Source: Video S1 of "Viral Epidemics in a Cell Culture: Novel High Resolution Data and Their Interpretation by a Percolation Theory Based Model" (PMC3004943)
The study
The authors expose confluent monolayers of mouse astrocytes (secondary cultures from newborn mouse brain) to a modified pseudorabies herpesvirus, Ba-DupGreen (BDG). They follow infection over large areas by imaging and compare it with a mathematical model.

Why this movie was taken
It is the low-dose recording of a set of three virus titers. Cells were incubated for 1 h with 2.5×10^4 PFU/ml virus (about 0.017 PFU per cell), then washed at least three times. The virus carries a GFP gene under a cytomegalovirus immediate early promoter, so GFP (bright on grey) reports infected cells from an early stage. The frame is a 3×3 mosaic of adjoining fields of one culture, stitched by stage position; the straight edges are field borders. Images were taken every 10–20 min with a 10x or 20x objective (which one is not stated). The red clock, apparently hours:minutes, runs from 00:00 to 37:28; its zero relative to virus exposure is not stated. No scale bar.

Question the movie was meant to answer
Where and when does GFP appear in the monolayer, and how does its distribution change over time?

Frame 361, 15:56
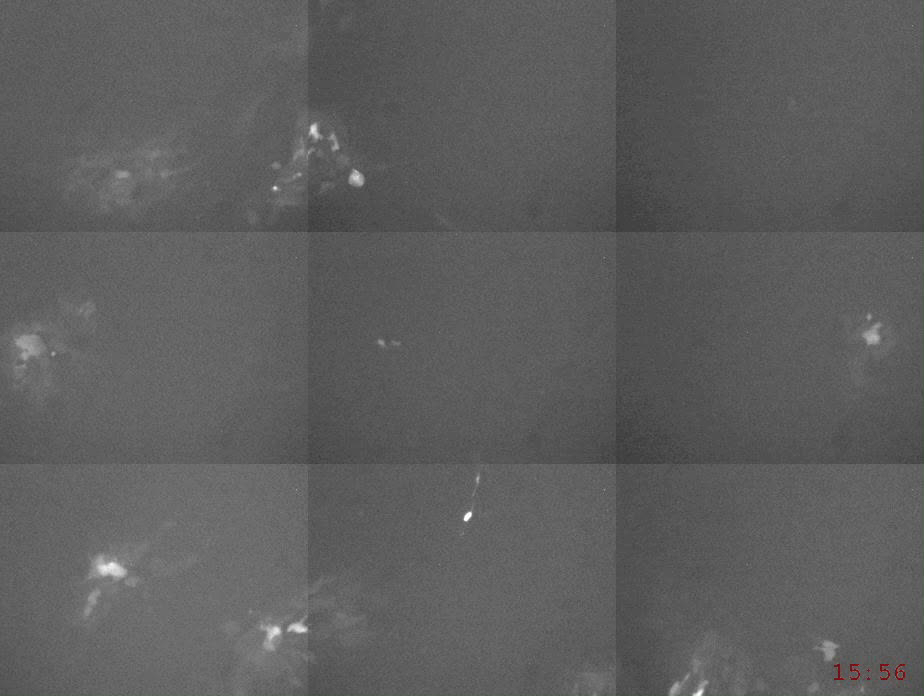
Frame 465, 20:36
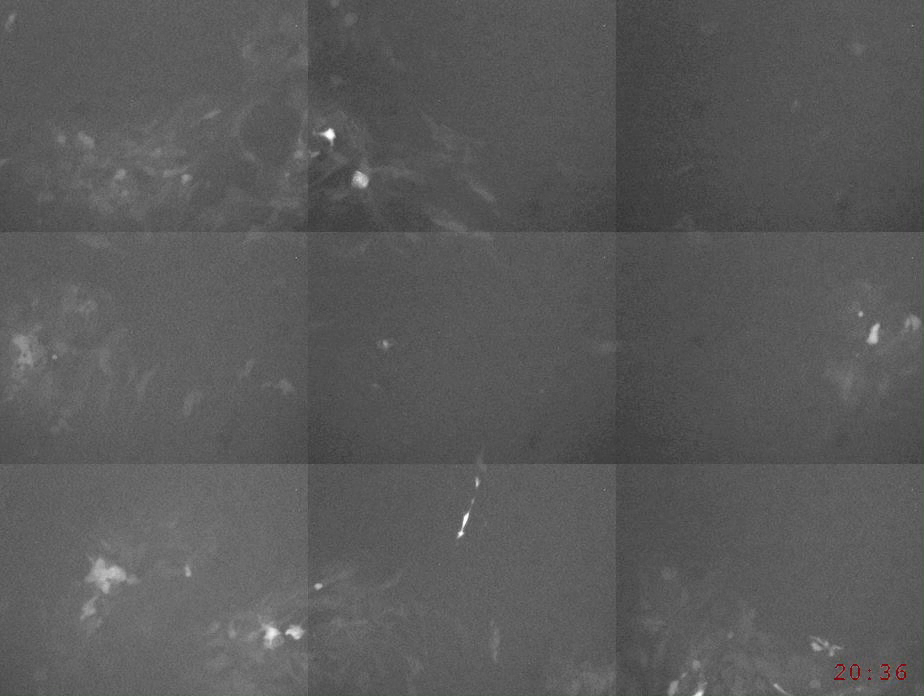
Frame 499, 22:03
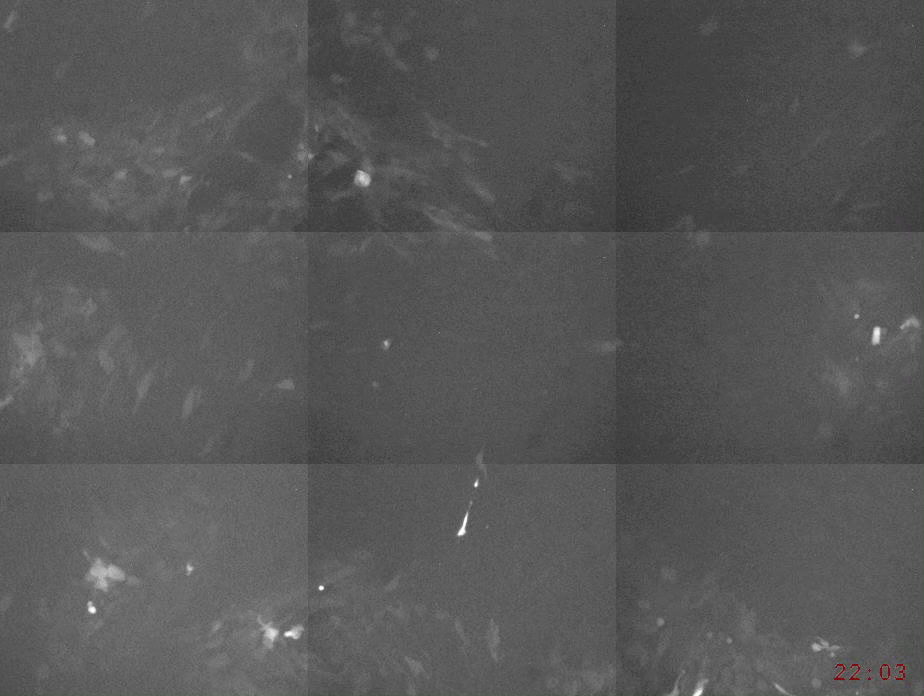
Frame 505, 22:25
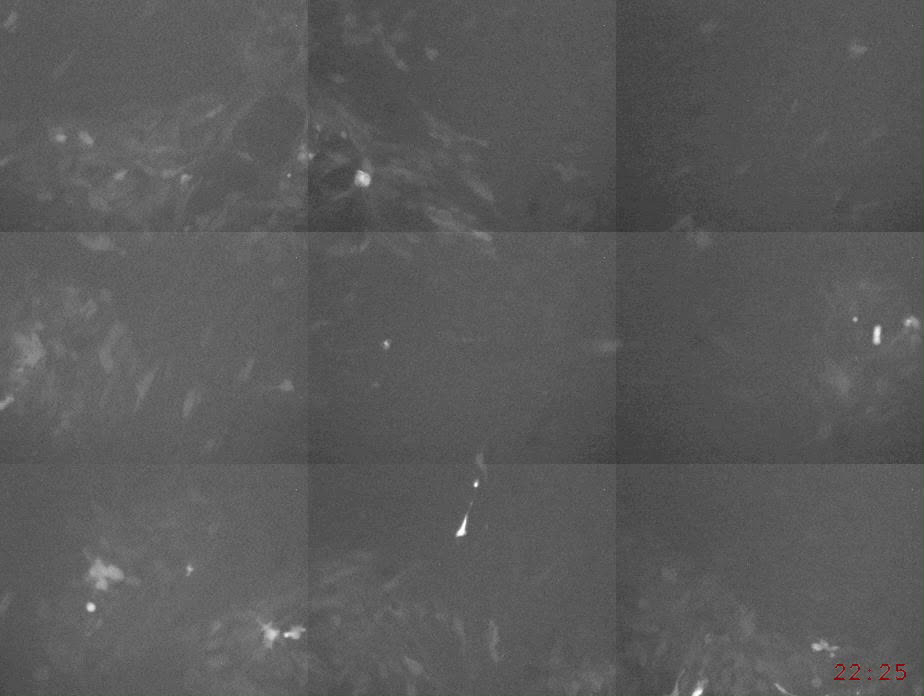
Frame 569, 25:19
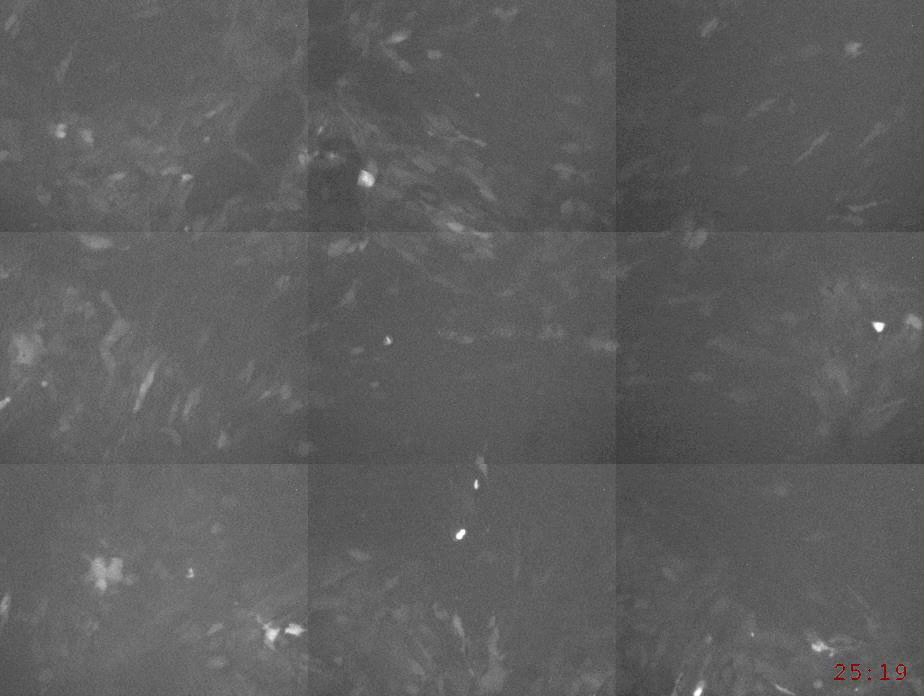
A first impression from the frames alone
New infections may spread preferentially along the local alignment of the astrocytes. Seen: newly reporting cells are elongated in shared directions that differ between regions: oblique beyond the upper cluster, nearly horizontal in the central row, a different oblique in the upper-right field. The first outlying cell and those that follow it beyond the upper cluster lie broadly along the long axis of those cells, and the central positives form a row end to end. Known: elongated cells in dense culture form aligned domains, and herpesviruses can pass at cell contacts. Inference: contacts at cell ends or long processes could carry infection farther along the axis, which would produce both gaps and directional foci without long-range diffusion. The notes treat spread as contact plus medium and do not consider direction.

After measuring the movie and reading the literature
Infection does not clearly follow astrocyte alignment
Infected astrocytes do lie in aligned patches, but the timing of about 590 tagged cells in one culture shows no two-fold preference for spread along the cells' long axes across the whole field, and cannot settle whether a smaller or purely local preference exists.

What cannot be shown comes first. Only one culture allows a usable test: automatic onsets in a second culture, S2, cannot recover a simulated two-fold bias. The mechanism, contacts at cell ends, is untested.

The first reader saw infected astrocytes elongated in directions shared within a patch, and proposed that infection travels along them. The patches are real: axes differ between fields and hold for hours.

Direction of spread was tested with Video S6, the authors' hand tagging of the same field, whose cells match S1 within about 4 px and brighten when tagged. Vectors to the nearest earlier positive are unrelated to the axis (593 events, cos2d -0.016, p=0.70) and in the reader's four regions 33-39 % fall within 30 degrees, against 33 % by chance. The first outlier lies near its axis; some followers lie across theirs; the central row fills out of order.

That angle test is weak, so I fitted who lights up next among cells that later become positive. From frame 361 on, for 594 cells, the along/across ratio is 1.00-1.22 depending on the orientation map, with upper bounds 1.22-1.49, and 17-70 % of spatially shifted orientation fields do as well. A two-fold bias over the whole field is excluded.

Several results lean the other way. Fits including earlier events exceed 1, and 6 of 18 exclude it. In aligned cells the ratio is 1.35 (0.82-2.01), 2.01 (1.35-3.00) and 1.49 (0.90-2.23) on three maps; shifted fields reach these in 30, 3 and 10 % of cases, and 3 of 9 settings exclude 1. The most aligned cells give estimates from 0.30 to 3.32. Four of seven clusters are elongated within about 20 degrees of their cells. Isolated far cells lean along the axis (n=39, p=0.02), but automatic detection reverses this. A local bias, even two-fold, therefore remains possible but unsupported.

I favour near-neighbour spread with little axis dependence, seen through elongated cells that make any set of positives look streaked. Gaps and outliers are left unexplained.

The source paper has no directional analysis and models an isotropic lattice; the figures opened, 2, 3, 7, 8, S1, S3 and S4, plot no orientation. The idea is in print for Marek's disease virus, where plaques follow aligned cells and become rounder when that order is lost (PMC3428312). Imaging all cells, uninfected included, on aligned and unaligned substrates would settle the local question.

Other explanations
1. Preference along the axis in aligned patches only (ratio about 1.3-2, possibly more), about 25 %. For: items b-e above. Against: depends on the orientation map and size cut (0.82-2.01 at coherence >0.35), map A gives 1.00 at the largest size cut, and rotating all axes by 45 deg gives a deviation as large (1.49, dLL 1.56, against 1.35, dLL 0.62). Automatic detection gives the opposite sign for far cells: -0.177, n=49, p_down 0.03.
2. Two-fold or stronger preference over the whole field, under 3 %. Against: all whole-set upper bounds in checks are at or below 1.65, n=446-636. In coherent cells alone two-fold is not excluded: no simulation of 40 at 2.0 fell as low as the map-A value, but maps B and C include it.
3. Preference across the axis, under 5 %. For: early coherent-cell fits below 1 (e.g. 0.37, dLL 5.95 at lam 20); S1 and S2 automatic angles lean across (-0.056 p_down 0.10; -0.092 p_down 0.053). Against: those fits mixed coherent events with a risk set of all cells; matching gives 1.28-1.45. The focus vectors are explained by layout.
4. Convection: the paper saw it in other cell lines and says not here. Not tested by me.
5. Seams or compression: the alignment persists over hours and across frames, so it is not an artefact.

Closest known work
PMC3428312 (opened in passages), nearest: Marek's disease virus, a GFP alphaherpesvirus, in sheets of elongated chicken skin cells. Same idea: plaques follow the semi-ordered cells, can lie parallel, become rounder when Rho-ROCK is inhibited, and "MDV infection may progress preferentially from one cell to another in plaques periphery, when their stress fibers are matched in a row". Differs: virus, cell type, strictly cell-associated spread, and plaque shape at an end point rather than timed cell vectors. Left as new, if the effect were real: the same bias for PRV in astrocytes, shown cell by cell. That is not shown here.
PMC3004943 (opened): the source; no directional analysis.
PMC13059447 (title and opening only): PRV-induced tunnelling nanotubes carrying virus in neuronal cells.
PMC2426917 (title and opening only): PRV spread along axons in a chamber.
Seven searches returned no report on PRV direction versus astrocyte alignment; they cover titles and abstracts only.

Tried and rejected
- Nearest-earlier-positive angle test (the reader's proposal): simulated 2.7-fold anisotropy moves it only from -0.031 to -0.010 (SD about 0.02), so its null, in the field and in each region, carries little weight.
- Coherent-cell fit with unmatched risk set suggested across-axis spread; reversed on matching.
- Far-outlier excess: +0.195, n=39, p=0.02; frames 361+: +0.200, n=29, p=0.013; but >80 px p=0.15 (n=21), 35-60 px -0.149 (n=64), and reversed by automatic detection. Uncorrected for many subsets.
- Focus vectors: -0.092 (n=289) and -0.217 coherent (n=116), reproduced by layout.
- Cluster elongation against cell axis, 7 clusters: within about 20 deg in 4 (UL 173 vs 154, MR 120 vs 104, LL 149 vs 141, bottom 167 vs 165), 44-67 deg apart in 3 (upper 170 vs 126, ML 143 vs 98, BR 178 vs 111). Four of seven leans towards the reader, but numbers are small and clusters touch edges or merge.
- Independent likelihood test on automatic onsets in S1 and S2: no power.

